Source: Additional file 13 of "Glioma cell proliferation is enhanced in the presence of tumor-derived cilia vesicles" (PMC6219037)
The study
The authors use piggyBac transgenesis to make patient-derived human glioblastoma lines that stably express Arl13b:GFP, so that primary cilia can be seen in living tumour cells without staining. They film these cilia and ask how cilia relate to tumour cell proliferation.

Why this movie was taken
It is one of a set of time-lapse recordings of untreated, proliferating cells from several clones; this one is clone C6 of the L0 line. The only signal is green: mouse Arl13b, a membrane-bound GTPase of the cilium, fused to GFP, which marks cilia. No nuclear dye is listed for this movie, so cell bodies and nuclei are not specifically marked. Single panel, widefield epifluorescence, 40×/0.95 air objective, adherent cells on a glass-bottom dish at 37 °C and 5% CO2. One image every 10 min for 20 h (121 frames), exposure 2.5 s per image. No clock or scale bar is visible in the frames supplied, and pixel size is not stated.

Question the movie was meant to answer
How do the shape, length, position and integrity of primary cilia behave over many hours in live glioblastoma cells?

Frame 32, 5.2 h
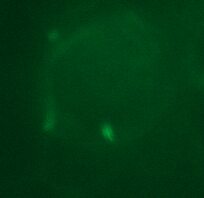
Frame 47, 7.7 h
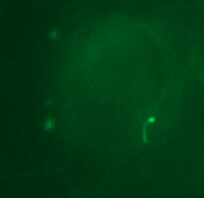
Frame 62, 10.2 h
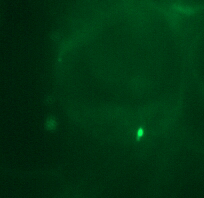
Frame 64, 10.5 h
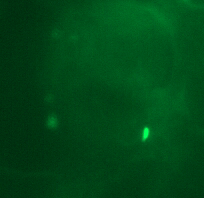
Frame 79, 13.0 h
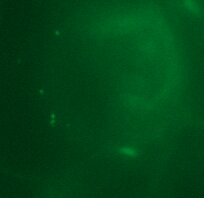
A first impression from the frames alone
Second, reversible stretching of the retained cilium to almost three times its apparent length. Seen: from 7.7 to 9.0 h the bulb moves away, the lower end moves relatively little, and the shaft becomes long, thin and dim. By 9.7 h it is about half that length, and by 10.2 h it is a compact bright body with no piece beside it. Inference: the same cilium that probably tore at 2.3-2.5 h is drawn out again but recovers, so scission may depend on how long or how hard it is pulled, or on local weakness. The rise and fall within about two hours seems fast for ordinary assembly followed by disassembly. Membrane drawn beyond the axoneme, or a cilium first flat and then end-on, are the main readings. Tilt alone would require the 7.7 h form to be strongly foreshortened, although it looked sharp over most of its length.

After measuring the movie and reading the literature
Torn cilium lengthens and collapses again, as captioned
After losing a piece, one tumour cell's cilium lengthens to about 12 µm and collapses to about 3 µm within roughly two and a half hours; the authors already describe this in the movie caption, and the cause remains untested.

What cannot be tested comes first. With one membrane label, one focal plane and ten-minute sampling, this movie cannot show whether microtubules fill the extended part or whether anything pulls it.

What is seen: one cilium that has lost a piece lengthens, from about 5.5 µm at 7.7 h to 12-13 µm at 8.8-9.0 h, then collapses to about 2.8 µm at 10.2 h (scale borrowed from sister movies). That is just over twofold from 7.7 h; 'almost three times' needs an earlier, shorter form. During the fastest half hour the lower end moves further than the bulb, so the lower end is no fixed anchor.

The authors already say this. The caption describes retraction, near-complete re-extension and a further retraction, and the text says cilia extend, retract and re-extend. Reversals appear in 2 of 4 other movies opened. Figs 2, 3 and 4 do not plot this cilium. It is in the source paper.

The only addition is brightness. Across the episode total label has no clear relation to length (rho -0.07, n=24 frames), and in the 18 frames where bulb and shaft are resolved the log-log slope is 0.14 [-0.07, 0.41]. Building a cilium at constant label density would give about 1. This favours rearrangement of existing membrane, by drawing out or unfolding. It is far from decisive. In the 17 unsaturated frames label does rise with length (rho +0.55); neither of 2 sister movies that could be measured keeps label flat (rho +0.66, +0.69); and my first reading, that label leaves the bulb for the shaft, failed once overlapping shaft was subtracted (rho -0.09).

Two rivals are stronger than I first allowed. Tilt is disfavoured at theoretical blur, but retains 73-100% of flux if real blur is a quarter of that. A bright neighbour comes closest, about 5 µm, just at peak length (rho -0.82, n=9 dependent frames), which suits pulling; yet no link is seen, and the cilium is kinked soon after. Growth at about 0.2 µm per min lies within published ciliary rates, so speed does not exclude it. Length fluctuation, alone or with shedding, is known in other cells.

The first reader's wider idea, that scission depends on the strength or length of pull, compares one torn with one untorn episode without any force measure and stays untested. Overall: a real event, already reported, whose mechanism cannot be told here.

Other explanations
Mechanism rivals:
1. Tilt or an out-of-plane move, about 20% as the main cause. A model of a 12 µm rod put at 60-90° retains 0.10-0.45 of the flux in the same mask at full theoretical blur, 0.27-0.82 at half blur, but 0.73-1.00 at quarter blur. The compact form retains about 1.3x. So tilt is disfavoured only if real blur is near theory; my earlier rejection was too strong.
2. Growth and resorption of the axoneme with new label, about 15%. For: two sister movies and the unsaturated frames show more label with length. Against: slope well under 1. Speed alone does not exclude it: Chlamydomonas resorbs at 0.3-0.7 µm/min, mammalian gradual loss averages 0.08 µm/min.
3. A mixture, about 15%.
Folding in place is a form of the best explanation and cannot be told from stretching.

Driver rival, separate scale: pulling by a neighbour, about 30%. For: the bright neighbour is closest (33 px, about 5 µm) at peak length, f54, and distance falls as length rises (rho -0.82, n=9 frames, one episode, frames not independent). Against: it stays about 5 µm off, no link is seen, the cilium is kinked at f55, and the distance includes the bulb's own movement, so the correlation is partly built in.

Artefact by drift or repeated frames: not supported; debris stays put while the cilium moves.

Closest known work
Nearest: PMC6219037 (source; passages and figures opened). Same event in words. What is left as new is only photometry of one episode: label rises less than in proportion to length.

PMC6699714 (passages read): live SSTR3-GFP cilia, loss rates, 'rapid length fluctuations' in a cilium that is not lost. Differs: the example changes about 1.7 µm over 12 h; no flux-against-length test in the passages read.

PMC12324684 (passages read): CCDC66-depleted IMCD3 cilia fluctuate in length and shed more; cytochalasin D reduces fluctuation. Same kind; differs in cell type and in needing depletion.

PMC3541541 (passages read): adhesive cilia-cilia bridges in MDCK cells, a possible means of pulling; no stretching episode in the passages read.

PMC10235904 (passages read): review of live ciliary imaging, no equivalent found.

PMC7105448 (abstract in search only): cilium mechanics; no length change in the abstract.

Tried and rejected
Withdrawn: bulb-to-shaft transfer. The raw rho of -0.78 came from the fixed aperture taking in shaft in compact frames; corrected rho -0.09. Withdrawn: firm rejection of tilt, which depends on the assumed blur. Corrected: the neighbour is not irrelevant; it is closest at peak length. Rejected: flat flux as a general property, 0 of 2. Rejected: drift and repeated frames. A first sister-movie measurement printed nothing and was rerun. File 10 tracing failed on its dim shaft. Debris flux was too focus-dependent to correct the flicker. Ten title-and-abstract searches of open PMC found no matching length cycle with label measured.

